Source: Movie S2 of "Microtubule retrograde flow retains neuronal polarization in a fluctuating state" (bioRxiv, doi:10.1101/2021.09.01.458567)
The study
The authors culture hippocampal neurons from embryonic mice (E16.5-17.5) and use live imaging, with light-switchable fluorescent tubulin, to study the microtubule array inside neurites (the projections growing from the cell body, or soma) around the time an axon forms.

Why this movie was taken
It is part of the basic description of neurons without an axon, after one day in culture, with no drug treatment. The neuron expresses the tubulin TUBB2a fused to Dronpa, a photoactivatable fluorophore. The whole cell was first bleached with 488 nm light, then small patches in one neurite were switched on with a 405 nm laser. Part of the soma was bleached again before each frame to limit background. Left panel: the cell before photoactivation (-02:00 min). Right panel: the same field after photoactivation; the printed clock reads 00:30 to 04:00 min in the first and last usable frames. White = Dronpa-tubulin signal. Arrows mark the two photoactivated sites. The scale bar is unlabelled here; the related figure gives 20 µm for overviews.

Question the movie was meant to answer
What happens over time to tubulin patches marked in the same neurite, including their positions relative to the soma and to each other?

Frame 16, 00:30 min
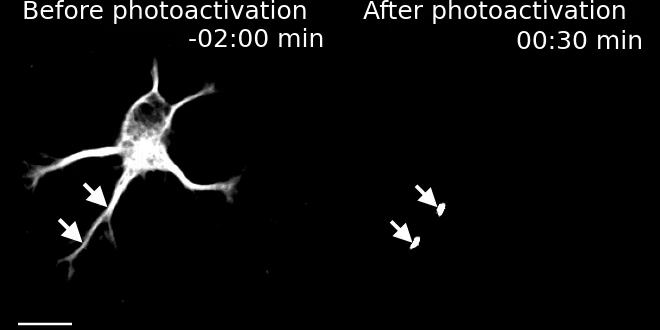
This is a young hippocampal neuron that has not yet chosen an axon: five short neurites leave the soma, most ending in splayed, growth-cone-like tips, and none clearly outgrows the rest. Before activation, Dronpa-tubulin fills the soma around a dim region, probably the nucleus, and runs into every neurite, where microtubules act as both scaffold and transport track. From other work, microtubules in such early neurites point in both directions. They grow and shrink at their ends, and motors such as dynein and kinesins can slide whole polymers.

The experiment marks tubulin at two sites along one neurite, the nearer one beside a small side branch. A fixed array would hold both marks in place, while bulk movement would carry them together at constant spacing. Independent sliding would change their spacing or spread each mark, and subunit turnover would dim them where they sit.

At 00:30 both marks are compact and bright, about 15 µm apart if the bar is 20 µm, with the rest of the cell dark. Free tubulin dimers should diffuse many micrometres in 30 seconds, so the retained signal is probably mostly tubulin built into microtubules. Motion cannot be judged yet; these positions are the reference.

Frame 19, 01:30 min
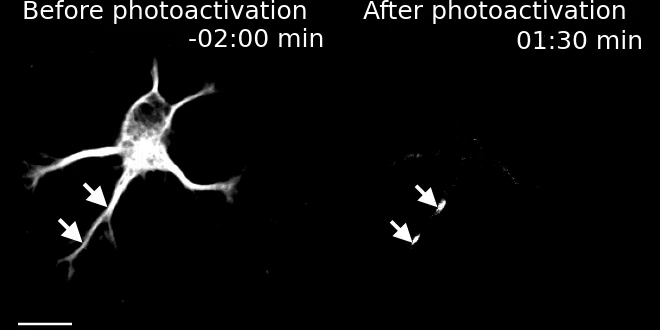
The microtubules marked in this neurite appear to be creeping toward the soma. Both patches now lie slightly closer to the cell body than at 00:30, by roughly 1 µm in one minute if the bar is 20 µm, and their spacing has barely changed. The leading edge of each patch has advanced, and the distal patch's trailing edge has followed, so one-sided fading alone does not easily explain the shift. Matched movement fits the array sliding as a unit, probably driven by motors, better than independent sliding, but the displacement is still small. Retraction of the whole neurite could look similar, and its outline is not visible after bleaching.

Both patches have also shrunk and dimmed, probably through subunit turnover, loss of remaining free dimers and some bleaching. The nearer one leaves a faint tail toward the tip, perhaps polymer that lags or tubulin that has been released. Faint specks in the soma and other neurites may be diffused activated dimers or recovering Dronpa background; they do not show polymer transport.

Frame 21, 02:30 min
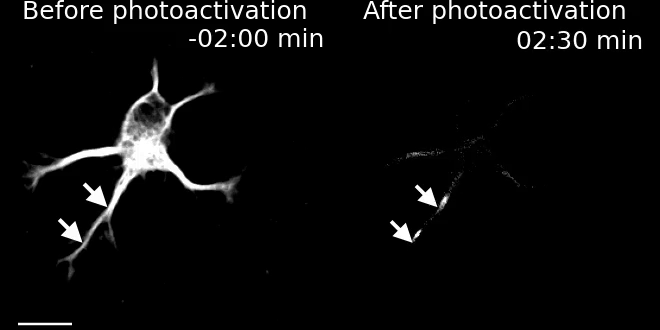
The microtubules marked in this neurite keep moving toward the soma as a group. Both patches have pulled further from their fixed arrows, by roughly 2 µm in this minute if the bar is 20 µm, the nearer one perhaps slightly more, so they now lie about 16 µm apart. The thick unmarked neurite on the marked side of the soma holds its place, so drift of the whole cell is an unlikely cause. Continued near-matched movement strengthens the case for a coupled array sliding under force, although the neurite tip is still too dark to exclude retraction.

The nearer patch has dimmed and stretched along the neurite, suggesting that some polymers slide slightly faster or slower than their neighbours, or that marked subunits are being released and rebuilt nearby. Meanwhile, weak Dronpa-tubulin signal has risen across the soma and most neurites, including between the nearer patch and the soma. Its appearance in several distant neurites fits diffusing activated dimers or Dronpa recovery better than polymers travelling from the marks.

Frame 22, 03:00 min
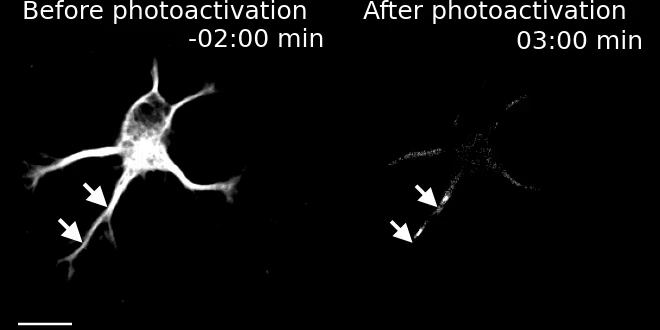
The marked array keeps moving toward the soma, though this half-minute supports it less evenly than before. The distal patch has shifted as a whole, leading and trailing edges together, by about 1 µm if the bar is 20 µm. The nearer patch mainly lost its tipward part, leaving a shorter bright core whose leading edge advanced by only about 0.5 µm. Its apparent step could therefore partly reflect local loss of marked tubulin, by depolymerization or bleaching. Spacing between the bright cores remains about 16 µm, still consistent with microtubules sliding together.

Weak Dronpa-tubulin signal has risen further across the soma and in the other neurites, and it now also surrounds the nearer patch on both sides. Such a cell-wide rise probably reflects diffusing activated dimers or Dronpa recovery. As the marks fade into this background, their edges become less reliable than their bright cores for tracking polymer.

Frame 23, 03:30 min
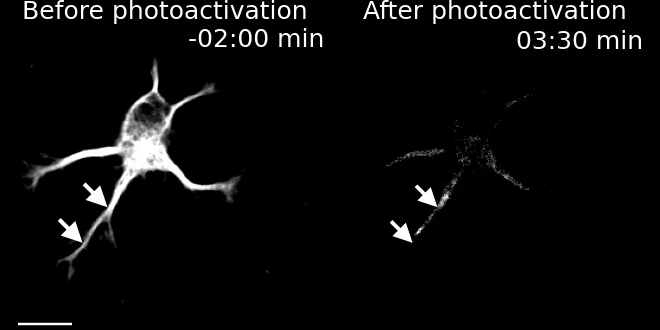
The marked microtubules take a smaller step toward the soma in this half-minute. The centre and trailing edge of the distal patch advance by roughly 0.5 µm, if the bar is 20 µm, and the brightest part of the nearer patch by about 0.3-0.4 µm, close to the limit of what can be resolved. Both patches slow together and stay between 15 and 16 µm apart, as a coupled array would. Both still lie somaward of their arrows, so the earlier displacement is kept.

The distal patch remains a short bar, but thinner and grainier, having lost about a quarter of its displayed signal. The nearer patch loses its sharp core and becomes a grainy streak running back to its arrow. Subunit turnover, bleaching and polymers sliding at different speeds could all contribute. Faint signal now also fills the neurite between the two patches and the nearer patch's tipward side, so its shortening at 03:00 is weak evidence for depolymerization.

Dronpa-tubulin signal rises in the lower soma and the base of an unmarked neurite but not in the upper neurites, so this background is uneven.

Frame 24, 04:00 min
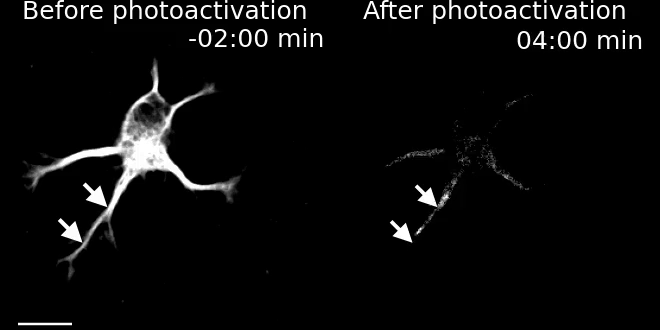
The array shows no new movement in this half-minute: both marks, the soma and the unmarked neurites match 03:30. Even the grain of the weak Dronpa-tubulin signal, which should vary between exposures, is essentially the same. The image is therefore probably repeated under a new clock and cannot show that sliding has stopped or that fading and turnover have paused.

The usable record thus ends at 03:30. By then the marked microtubules had moved about 4.5 µm toward the soma in three minutes, if the bar is 20 µm, or roughly 1.5 µm per minute, with their spacing held between 15 and 16.5 µm. That argues against a fixed array and against the two sites moving independently, and fits a coupled array carried toward the soma, probably by motors. What pulls or pushes it remains a guess, and retraction of the whole neurite is still not excluded, because its tip stays dark.

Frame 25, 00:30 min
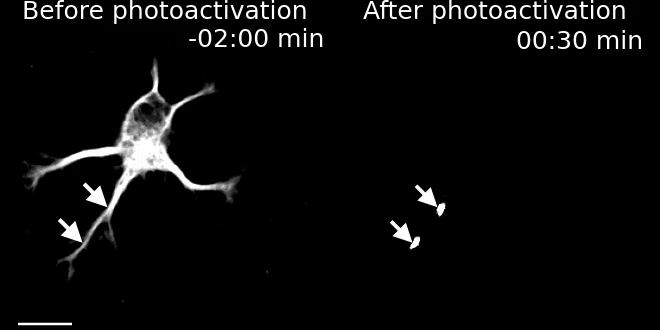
The neuron has not pulled its microtubules back out or relit them: the clock has returned to 00:30 and the movie is replaying. The compact marks and dark soma are the original starting state, not a biological reversal.

Seeing start and end side by side does sharpen the main result. The distal mark's trailing edge finished about where its leading edge began, so this tubulin left its activated site, which fading in place could not produce. The bright cores of both marks moved a similar distance, about 4.5 µm if the bar is 20 µm, and end within about 0.5 µm of their starting spacing.

Such matched movement best fits a linked microtubule array flowing toward the soma, with the nearer mark's spreading probably reflecting turnover or some unequal sliding. The driving force, and any contribution from neurite retraction, remain unresolved.

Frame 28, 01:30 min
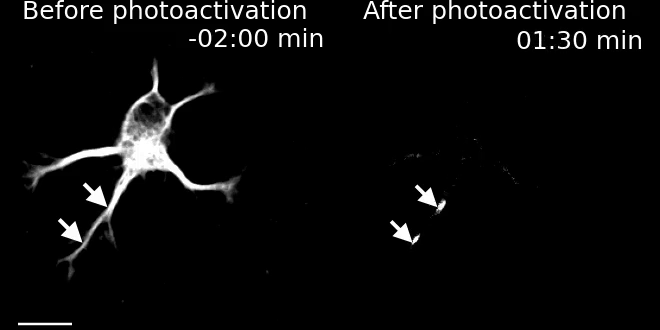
The marked microtubules are shown again in their first minute, so this replay adds no independent evidence, but it clarifies the order of events. Both marks' leading edges advance toward the soma mainly between 00:30 and 01:00, by roughly 1 µm for the nearer mark and 0.5 µm for the distal one if the bar is 20 µm. Fading should make those edges recede, so this early advance supports polymer sliding. By 01:30 the edges have barely gone further, although the centre of the distal mark moves on by about another 0.5 µm, partly because it loses its tipward end. Slow sliding masked by fading fits this as well as a halt does.

My first 01:30 note gave that trailing edge too much weight: its late shift could be partly turnover or bleaching, leaving early sliding as the stronger evidence.

Faint Dronpa-tubulin specks emerge almost together in the soma and distant neurites, without an evident front spreading from the marks. By 01:30 the bases of two unmarked neurites are brighter than the stretch between the nearer mark and the soma, which held as much tubulin before bleaching. That favours Dronpa recovery, or display rescaling as the marks dim, over diffusing activated dimers, although the somatic rebleaching may also have dimmed that stretch.

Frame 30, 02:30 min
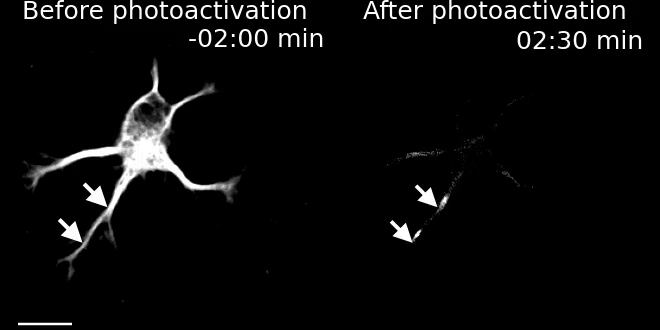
The marked microtubules speed up toward the soma in this replayed interval. The distal mark shifts by roughly 0.5 µm before 02:00 and by more than 1 µm after it, if the bar is 20 µm, with its trailing edge leaving the arrow. The nearer mark advances over the same minute too, and both marks make their largest steps between 02:00 and 02:30. This shared timing supports coupled sliding, probably motor-driven. The nearer front's advance is less certain than its core's, because faint specks already lie ahead of it by 02:00.

Between 02:00 and 02:30 the nearer mark lengthens. Its front advances while faint signal stays near the arrow, so some polymers may lag, or released subunits may be rebuilt nearby.

Dronpa-tubulin signal rises early in an unmarked neurite across the soma and soon exceeds that in the soma, which is partly rebleached before each frame. Activated dimers would have to cross that soma, so I now favour local Dronpa recovery more than my first 02:30 note did.

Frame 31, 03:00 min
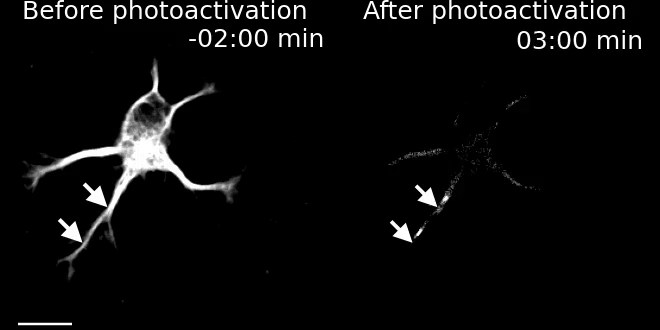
The marked microtubules take another step toward the soma in this replayed half-minute, with both marks contributing. The distal mark shifts as a whole by about 1 µm, and the brightest core of the nearer mark moves slightly less, if the bar is 20 µm, keeping the spacing near 16 µm. The nearer mark's front advances only about 0.5 µm while its tipward half dims, so its core shift could mix sliding with local turnover or bleaching. The two-site match remains the better evidence for a coupled array, probably motor-driven.

Faint Dronpa-tubulin signal meanwhile fills in along the unmarked neurites and the soma. The upper neurite, across the soma from the marks, brightens along its shaft while the stretch toward the soma stays patchy, which again favours local Dronpa recovery over dimers spreading from the marks, though uneven thickness or rebleaching could leave such gaps. The marked neurite's tip remains dark, so retraction is still not excluded.

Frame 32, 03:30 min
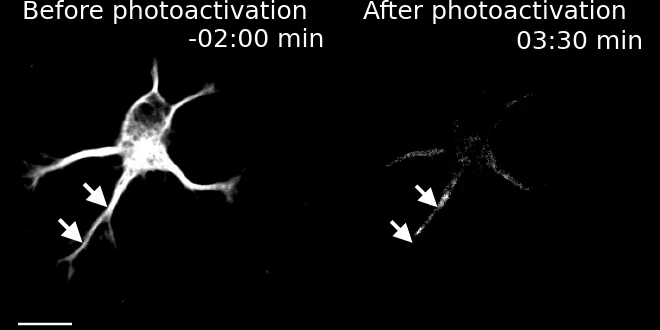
The array slows in this last replayed half-minute but still appears to creep toward the soma. The distal mark thins from a compact bar to a grainier one, about a quarter dimmer, and its centre and trailing edge sit roughly 0.5 µm further in, if the bar is 20 µm. The nearer mark's sharp core breaks into a longer, grainy streak, brighter both near its arrow and further somaward. Its brightest grain sits about 0.3-0.4 µm closer to the soma, too little to count alone, and with signal rising on both sides it need not be the same polymers. Turnover, unequal sliding, bleaching and background recovery could all contribute to the streak.

Both shifts point the same way and leave the marks between 15 and 16 µm apart, so this interval agrees with coupled movement, but 03:00 remains the last firm evidence for it.

Dronpa-tubulin signal strengthens from the lower soma into an unmarked neurite's base while its far end and an upper neurite fade, so the background is not simply spreading outward from the marks.

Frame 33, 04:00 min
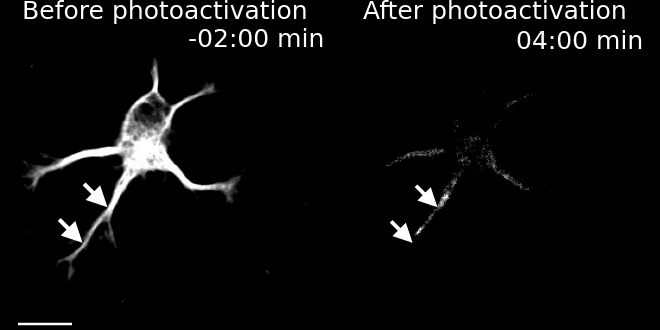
The marked array adds no new behaviour here: both marks, the soma and the unmarked neurites repeat 03:30 down to the individual specks of Dronpa-tubulin signal, as they did the first time through. Signal this faint should vary between exposures even in a motionless cell, so this is probably the same image under a later clock, and it cannot show that sliding, turnover or Dronpa recovery has paused.

The speed estimate does not depend on this endpoint. By 03:00 the distal mark had moved about 4 µm and the nearer one slightly more, if the bar is 20 µm, which again gives about 1.5 µm per minute. Two marks in one neurite thus moved toward the soma by similar amounts, slowly at first and fastest after 02:00, as expected of a linked microtubule array. Motor-driven flow remains the probable cause, with neurite retraction not excluded.

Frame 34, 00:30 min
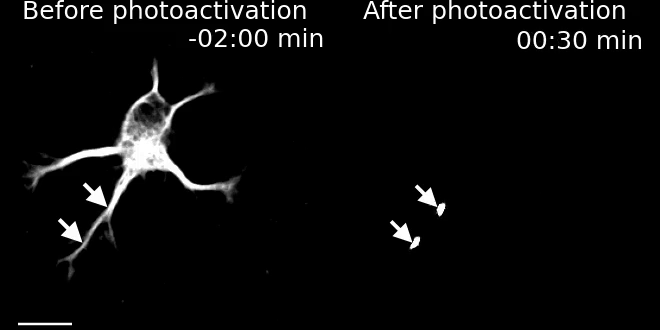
The neuron did not reverse anything here: the clock is back at 00:30 and the same recording is starting a third time, so the compact marks and dark soma are the original starting state, not an independent repeat.

Compared with the last usable pattern, the distal site carries the clearest message. By the end, tubulin no longer fills the place where it was activated; that stretch and the neurite beyond it are dark, while the remaining marked tubulin lies entirely somaward. Turnover with diffusion should scatter signal to both sides, so this one-sided clearing supports polymers sliding toward the soma, although thinner neurite near the tip could hide weak signal there. The nearer mark instead ends as a long streak still reaching its arrow, so some of its polymers may lag, or recovering Dronpa may blur its edge.

The matched shift up to 03:00 still favours a coupled, probably motor-driven array; neurite retraction is not excluded.

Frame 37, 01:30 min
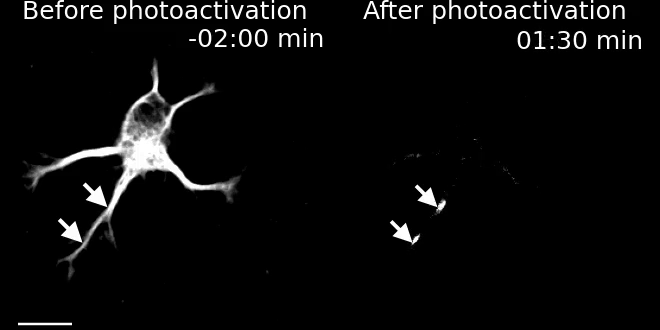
The marked microtubules make their small early step toward the soma again. This is the third showing of the same minute, so it adds no independent evidence. Both leading edges enter unmarked neurite mainly before 01:00, by about 0.5-1 µm if the bar is 20 µm, and then hardly advance. Because fading pulls such edges back, the array may still have been sliding slowly.

The nearer mark's faint tail needs a correction: by 01:30 it reaches roughly 2 µm tipward of that mark's original edge. Polymers merely lagging behind the flow would stay inside the activated stretch, so my first 01:30 note's lagging-polymer explanation cannot account for this part. Released subunits spreading or being rebuilt nearby, a few polymers moving tipward, or Dronpa recovery remain possible. Specks on the somaward side and in unmarked neurites favour recovery.

The distal mark also narrows across the neurite by 01:00. Activated free dimers may be dispersing to leave mainly the microtubule bundle, although fading of an overexposed patch would look the same.

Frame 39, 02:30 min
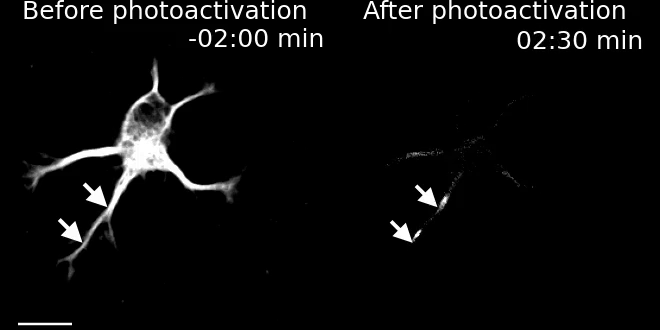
The marked microtubules slide further toward the soma, the clearest movement in the usable record, though this third showing adds no independent evidence. The distal mark is the better witness: it advances as a compact bar, its trailing edge leaves the arrow, and the neurite around it stays nearly dark.

The nearer mark is harder to read. Dronpa-tubulin specks lie just ahead of it by 02:00 and join it by 02:30, so recovering background may exaggerate its advance and lengthening, although its core remains much brighter than those specks.

That background broadly follows each unmarked neurite's original tubulin content, strongest in the thick neurite on the marked side of the soma and weakest in the thin upper ones. The soma is the exception, but part of it is rebleached. This pattern fits local Dronpa recovery, although diffusing dimers would also be more plentiful in thicker neurites.

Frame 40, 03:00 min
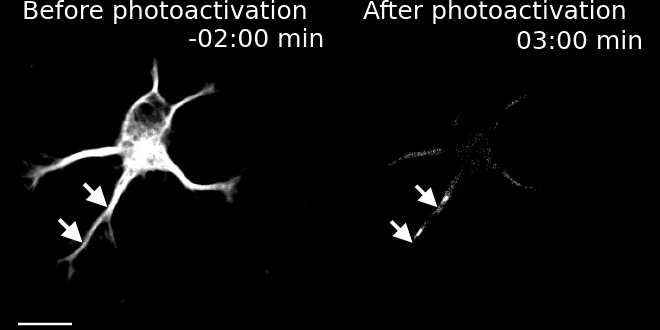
The marked array makes another step toward the soma, and this third showing adds no independent evidence. The distal mark moves as a compact bar by about 1 µm, if the bar is 20 µm, and the nearer mark's brightest core shifts nearly as far, as expected of linked microtubules, probably motor-driven. The nearer mark's front advances only about 0.5 µm, so its core shift could partly be tipward fading.

Dronpa-tubulin signal near that mark's arrow now looks like the surrounding background: separate grains, dimmer than the core and continuing tipward, brightening as unmarked neurites do. Recovering Dronpa is therefore a likelier source for much of this tail than marked polymers lagging behind the flow, though a few laggards could hide there.

My last note tied recovery too closely to neurite thickness: one thin upper neurite now brightens along its outer shaft to rival a thicker one. The weak signal is too variable from frame to frame to decide between recovery and diffusing dimers.

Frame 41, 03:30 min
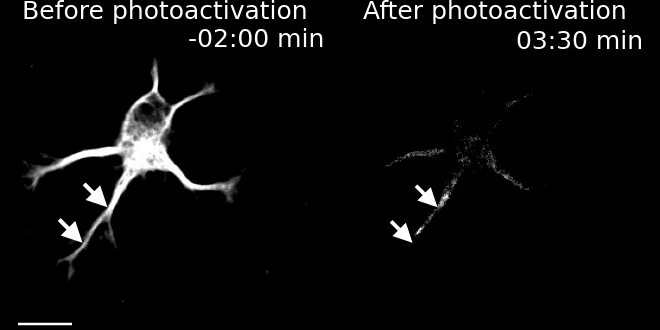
The array moves little in this half-minute, and this third showing adds no independent evidence. The distal mark loses about a quarter of its displayed signal and becomes thinner and grainier, but it remains a bar, with its centre and trailing edge about 0.5 µm further toward the soma if the bar is 20 µm. The nearer mark's brightest part shifts by 0.3-0.4 µm. Each shift is near the limit of resolution, yet both point the same way, so the array probably slowed and did not clearly stop.

The nearer mark's core breaks up, while signal strengthens between that core and its arrow, further somaward, and in the gap between the two marks. Polymers only sliding or losing subunits would not brighten the stretch behind them, so recovering Dronpa or redistributed tubulin probably adds to this streak.

Dronpa-tubulin also brightens in the lower soma and one neurite base and weakens in an upper neurite. A small focus change or signal near the detection threshold could contribute to such unequal changes. The coupled-sliding conclusion still rests mainly on the record to 03:00.

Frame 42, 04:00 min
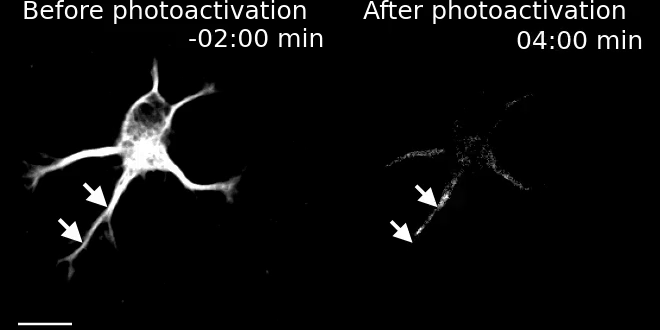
The neuron shows no new microtubule behaviour in this interval. Both marks, the soma and the unmarked neurites again match 03:30 down to single specks of Dronpa-tubulin, so this is probably the same exposure under a later clock. It cannot show that sliding, subunit turnover or Dronpa recovery has paused.

The repeat also leaves unclear which of the two times this exposure belongs to. If it was really taken at 04:00, the small last step of about 0.5 µm and the distal mark's partial fading took up to a minute, and the array had slowed even more than it seemed.

The main conclusion does not depend on this: up to 03:00, two marks in one neurite moved toward the soma by similar amounts, keeping about 15-16 µm apart if the bar is 20 µm. A linked array, probably carried by motors, explains that best, with retraction of the neurite still not excluded.

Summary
In this young hippocampal neuron, no neurite has clearly become an axon, and all contain microtubules that support the projection and serve as transport tracks. Two tubulin patches lit in one neurite reported how that array behaved. At 00:30 both were compact, as expected if most marked tubulin was built into polymer. They moved slowly toward the soma until 02:00, fastest from 02:00 to 02:30, and on through 03:00. By then the distal patch had moved about 4 µm and the nearer one slightly more, roughly 1.5 µm per minute, with spacing near 15-16 µm, if the bar is 20 µm. A linked array carried by some force explains this best. The movie does not show whether microtubule motors or actomyosin supplied it. Both marks dimmed, probably through subunit turnover and bleaching, and the nearer one became a grainy streak. Weak signal rose in the soma and unmarked neurites, probably from Dronpa recovery, though diffusing dimers could contribute. By 03:30 the marks were grainy and had moved only a little further; 04:00 repeats that image, and later showings replay the recording.

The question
The two patches moved toward the soma together and kept nearly the same spacing. The movie answers the position question clearly for this neurite from 00:30 to 03:00, and its cause only partly. The best evidence is 00:30 against 03:00: the distal patch has left its arrow as a compact bar, and the nearer patch's core has shifted about as far. At 01:30 the shift is about 1 µm; 02:30 shows the clearest movement. Fading in place cannot explain the emptied distal site, and an unmarked neurite held its position. Retraction of this neurite is not excluded, because its tip stays dark. In the sister recording (Movie S1), a mark moved toward the soma while its neurite kept its length, so retraction is not required. The 03:30 frame adds at most a small step and 04:00 adds none.

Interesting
Both marks sped up and slowed at about the same times: slow at first, fastest around 02:00-02:30, slower by 03:30. A shared force on a linked array, or shared slipping of its attachments, may vary. Confidence is low, since the steps are small and the early marks are overexposed. In similar neurons, Rac inhibition slowed microtubule flow about threefold (PMC9635826), so actin may matter. Faster imaging with a stable second label, then dynein, kinesin or myosin inhibition, would test this.

This flow is fast. If the bars are 20 µm, marks in Movie S1 moved about 0.5 µm per minute, and stable microtubules in young rat neurons flowed at a median of 0.15 µm per minute (PMC12718633). The neurite may have been retracting, or simply flowing unusually fast. Confidence in the difference is moderate, because the bar is unlabelled. A membrane marker would show retraction.

The nearer mark, beside a side branch, lengthened while the distal mark stayed compact. Microtubules from the branch and the shaft may slide differently there. Confidence is low, because recovering background probably adds to the streak. Marking matched sites with and without branches, plus a bleached control without activation, would separate these.

The distal site emptied toward the soma. If the neurite keeps its length, new polymer must refill its outer part, probably by growth near the tip. Confidence in the clearing is fairly high, but refilling is a guess. EB3 comets would show growing ends.

